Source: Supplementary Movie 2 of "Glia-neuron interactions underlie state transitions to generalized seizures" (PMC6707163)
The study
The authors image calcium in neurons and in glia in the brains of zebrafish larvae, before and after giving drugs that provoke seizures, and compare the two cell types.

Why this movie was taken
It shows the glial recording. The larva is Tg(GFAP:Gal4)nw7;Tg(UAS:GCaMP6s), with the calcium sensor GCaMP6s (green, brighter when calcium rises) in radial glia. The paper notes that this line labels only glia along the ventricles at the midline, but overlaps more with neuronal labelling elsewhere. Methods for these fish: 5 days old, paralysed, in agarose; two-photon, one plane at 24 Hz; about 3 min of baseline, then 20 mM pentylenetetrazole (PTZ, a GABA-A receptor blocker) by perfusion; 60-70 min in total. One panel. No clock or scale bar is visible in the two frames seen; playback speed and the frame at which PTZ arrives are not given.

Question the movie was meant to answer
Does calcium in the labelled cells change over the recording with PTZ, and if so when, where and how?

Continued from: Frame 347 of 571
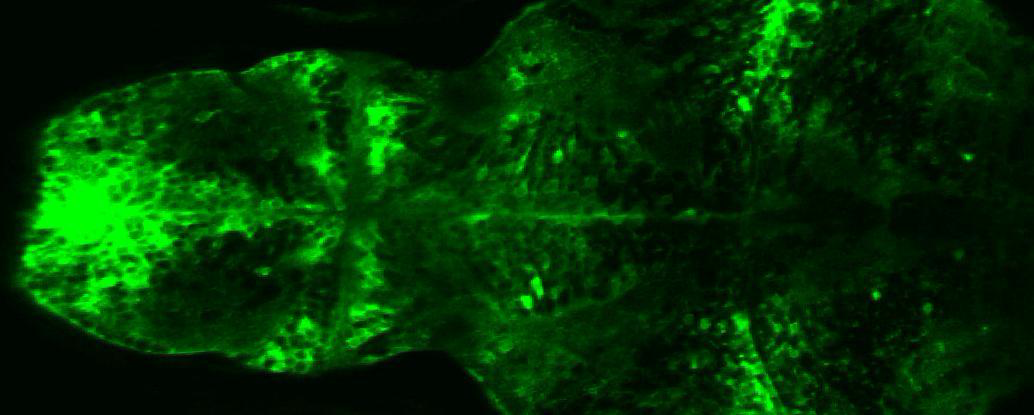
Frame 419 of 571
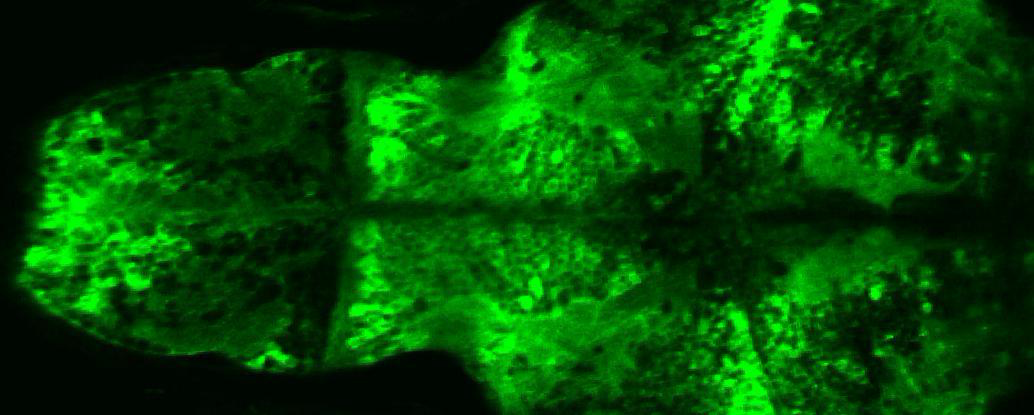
The neuronal network now shows two scales of activity: frequent bursts confined mainly to midbrain and hindbrain, and rarer seizures that also take the telencephalon. Bursts at frames 350, 355 and 359 leave the telencephalon mostly quiet beside forebrain glia that are still raised. Generalised seizures follow at 370-372 and 398-400, again with hindbrain and midbrain leading the telencephalon by about a frame, and each is followed within a few frames by another midbrain-hindbrain burst. Further confined bursts come at 379, 386, 392, 410 and 418.

The forebrain core rises after both generalised seizures, peaking near 375 and 404, and clears between them, while the confined bursts mostly leave it falling. The midbrain midline rises slightly after the first and hardly at all after the second. Thus the coupling has changed: early in the recording, hindbrain-led bursts that spared the telencephalon drew full surges, whereas comparable bursts now mostly do not. Glia may be refractory or partly depleted after such frequent activation, or may now need local telencephalic activity.

Glial uptake or local inhibition could restrain the forebrain between seizures, though neuronal exhaustion would look the same. By 419 the midbrain midline is dark between bright flanks; different cells are now in view beside it, so a slow plane shift is at least as likely as a true loss of signal.

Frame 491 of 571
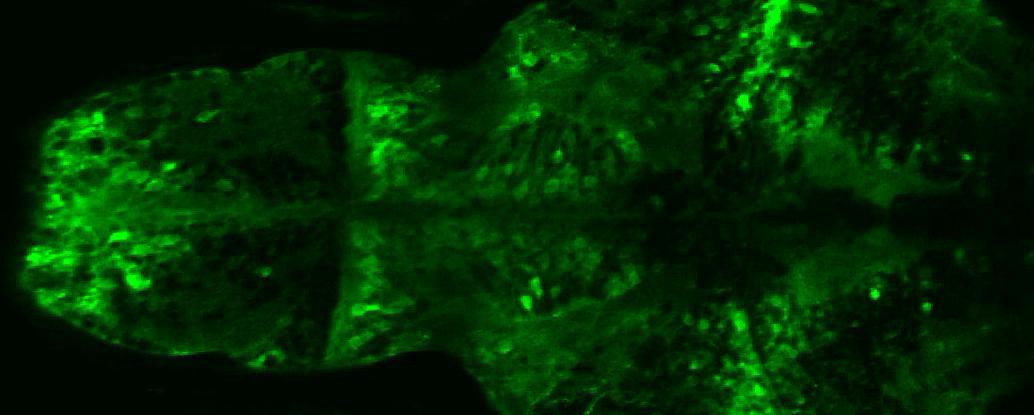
Midbrain-hindbrain bursts keep recurring every few frames, and one further generalised seizure, at frames 442-444, draws the only large glial surge of the interval. After bursts at 424 and 427, which raise the forebrain core very slightly, activity is weaker through the 430s and the core falls to a low level. At 442 hindbrain and midbrain are already near their peak while the telencephalon is only joining, most strongly at its back; by 443 it too nears the display limit, with forebrain midline glia still low. The core then climbs steeply to about 448 and clears slowly afterwards.

Confined bursts follow at 448, 451, 456, 466, 470, 473, 478 and 490. The one at 466, which partly involves the telencephalon, lifts the core a little; the others leave it falling, including at 490, when the core is already low. Incomplete clearance is therefore not enough to explain the missing responses. Since early bursts triggered full surges without the telencephalon, a fixed need for telencephalic firing does not explain them either; reduced glial responsiveness, or a local need that arises only later, would.

The telencephalon is spared whether its glia are low (490) or raised (456), so raised glial calcium is probably not what restrains it. The midbrain midline shows no separate surge at 442-448, only following its bright flanks, and the plane shift prevents a firm reading. A few telencephalic cells stay bright from 455 to 491, suggesting prolonged calcium.

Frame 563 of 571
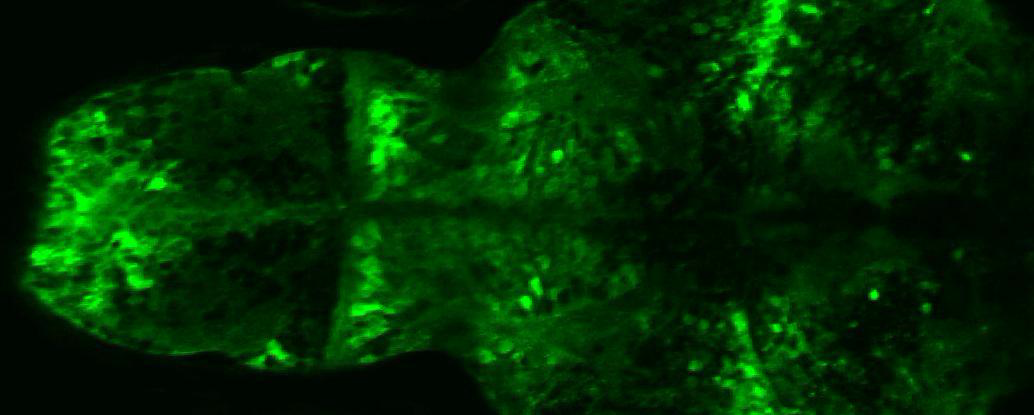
The network has two more generalised seizures, at frames 497-500 and 533-535, and the forebrain radial glia answer both. In each, hindbrain and midbrain lead and the telencephalon follows about a frame later. The anterior forebrain core is low beforehand, starts to rise as the telencephalon peaks (499 and 534), tops out about four frames later and clears over roughly 25-30 frames. Smaller midbrain-hindbrain bursts at 503 and 539 ride on these glial surges, which is why the core is bright then; it was raised by the preceding seizures rather than by those bursts.

Between and after them, bursts at 510, 514, 519, 522, 528, 544, 548 and 552 leave the core falling. The burst at 560, with slight telencephalic involvement, lifts it only marginally. By 563 neuropil is in a trough between brief bursts, and cells behind the transverse band and at the posterolateral telencephalon keep some of the calcium gained at 560.

The midbrain midline stays dark throughout, even during the generalised seizures. Its glia may have lost responsiveness, perhaps through store depletion, but the line is now dimmer than at the start of the recording and different cells flank it, so the slow plane shift has probably moved much of it out of view.

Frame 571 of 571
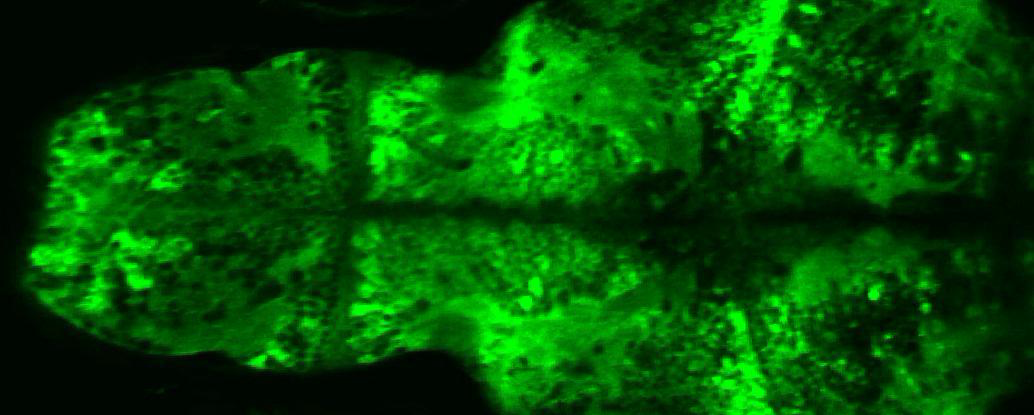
The recording ends as the network reignites, with neurons again active before any midline glial surge is visible. Midbrain and hindbrain neuropil flares on both sides at frame 564, only one frame after being dim, fades by 566-567 and recovers weakly by 568-569. At 571 it flares harder, and cells and neuropil at the back of the telencephalon join. This resembles the opening of earlier generalised seizures, in which hindbrain and midbrain led and disinhibited neurons recruited the forebrain, but the outcome is not recorded.

The flare at 564 draws no glial surge. Forebrain glia stay level and then keep clearing, and their core is fainter still at 571, although a slight plane shift may add to that last step. This again fits glia that now answer only the widest neuronal events. The midbrain midline stays dark between bright flanks, so lost responsiveness and plane shift remain unresolved.

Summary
Radial glia line the ventricles and respond to transmitter and ions from nearby neurons; PTZ weakens GABA-A inhibition, so neurons recruit one another. Times assume even sampling, about 6-7 s per frame.

The brain was quiet until calcium rose in scattered forebrain and hindbrain cells (frames 37-61, about 4-7 min). From 75-77 (about 8-9 min), hindbrain-led bursts, probably neuronal, were followed by surges in midline glia. Bursts peaking at 75, 94, 116, 135, 160 and 193 each drew a full surge, first about every two minutes; a moderate burst at 184 drew a partial one. The glia cleared calcium slowly, over a minute or more.

At 221-223 (about 23-27 min), activity generalised across telencephalon, midbrain and hindbrain. Nine similar seizures followed, peaking near 269, 277, 298, 342, 371, 400, 443, 499 and 534, with midbrain-hindbrain bursts every few frames for much of the time between. Those bursts mostly drew little or no glial rise. Midbrain midline signal became weak or absent late on, and the recording ended as activity reignited (571).

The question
Partly answered. Calcium clearly changes: midline glia are low at frame 1, show no matching rise by 73, then surge repeatedly from 76. The anterior forebrain midline responds most and clears last. The midbrain midline follows. The hindbrain midline is faint, but early on it rises about threefold, peaks first and clears within a few frames. These surges precede the first generalised seizure by about 15-18 min, so glia are engaged well before it. In all six full surges from 75 to 193 off-midline neuropil rises before the glia, as it does at 222 and 267, although a faint glial spot at 74 leaves the first onset open, and a small glial rise at 264-266 preceded the second generalised seizure.

PTZ arrival is unmarked, no untreated fish is shown, and off-midline cells and neuropil may mix neurons and glia. Saturation and a slow plane shift limit amplitude comparisons; causation is untested.

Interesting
Glial coupling to bursts changed. Early hindbrain-led bursts drew full forebrain surges although the telencephalic neuropil stayed quiet; later bursts as bright or nearly so (289, 350, 490) did not, and forebrain glia mainly answered seizures that took in the telencephalon. In rat slices, too, ictal but not interictal discharges raise astrocyte calcium (PMC2854117). A raised threshold, refractoriness or depleted stores could explain this. Fairly sure of the pattern, less of the cause; stimulate hindbrain neurons in graded steps early and late in PTZ, while imaging glia and extracellular potassium or glutamate.

In all ten completed generalised seizures, hindbrain and midbrain neuropil rose first and the telencephalon about a frame (roughly 5 s) later, the reverse of the anterior-to-posterior spread reported in other PTZ-treated larvae (PMC6424556). In the two longest (222, 268) the telencephalon also stopped first, with midbrain and hindbrain falling together; in the shorter ones it did not. Sure of the order in this plane, unsure why; block adenosine receptors or glutamate uptake separately and image volumes of neurons with a nuclear-localised sensor.

The midbrain midline stayed dark late, even during the seizures at 499 and 534, while forebrain glia still responded. Its glia may have depleted their calcium stores or lost receptors, but the imaged cells there had changed and the resting line was dimmer than at the start, so plane shift is a strong alternative. Low confidence; record volumes with a calcium-independent glial marker, then apply ATP or glutamate to test responsiveness.

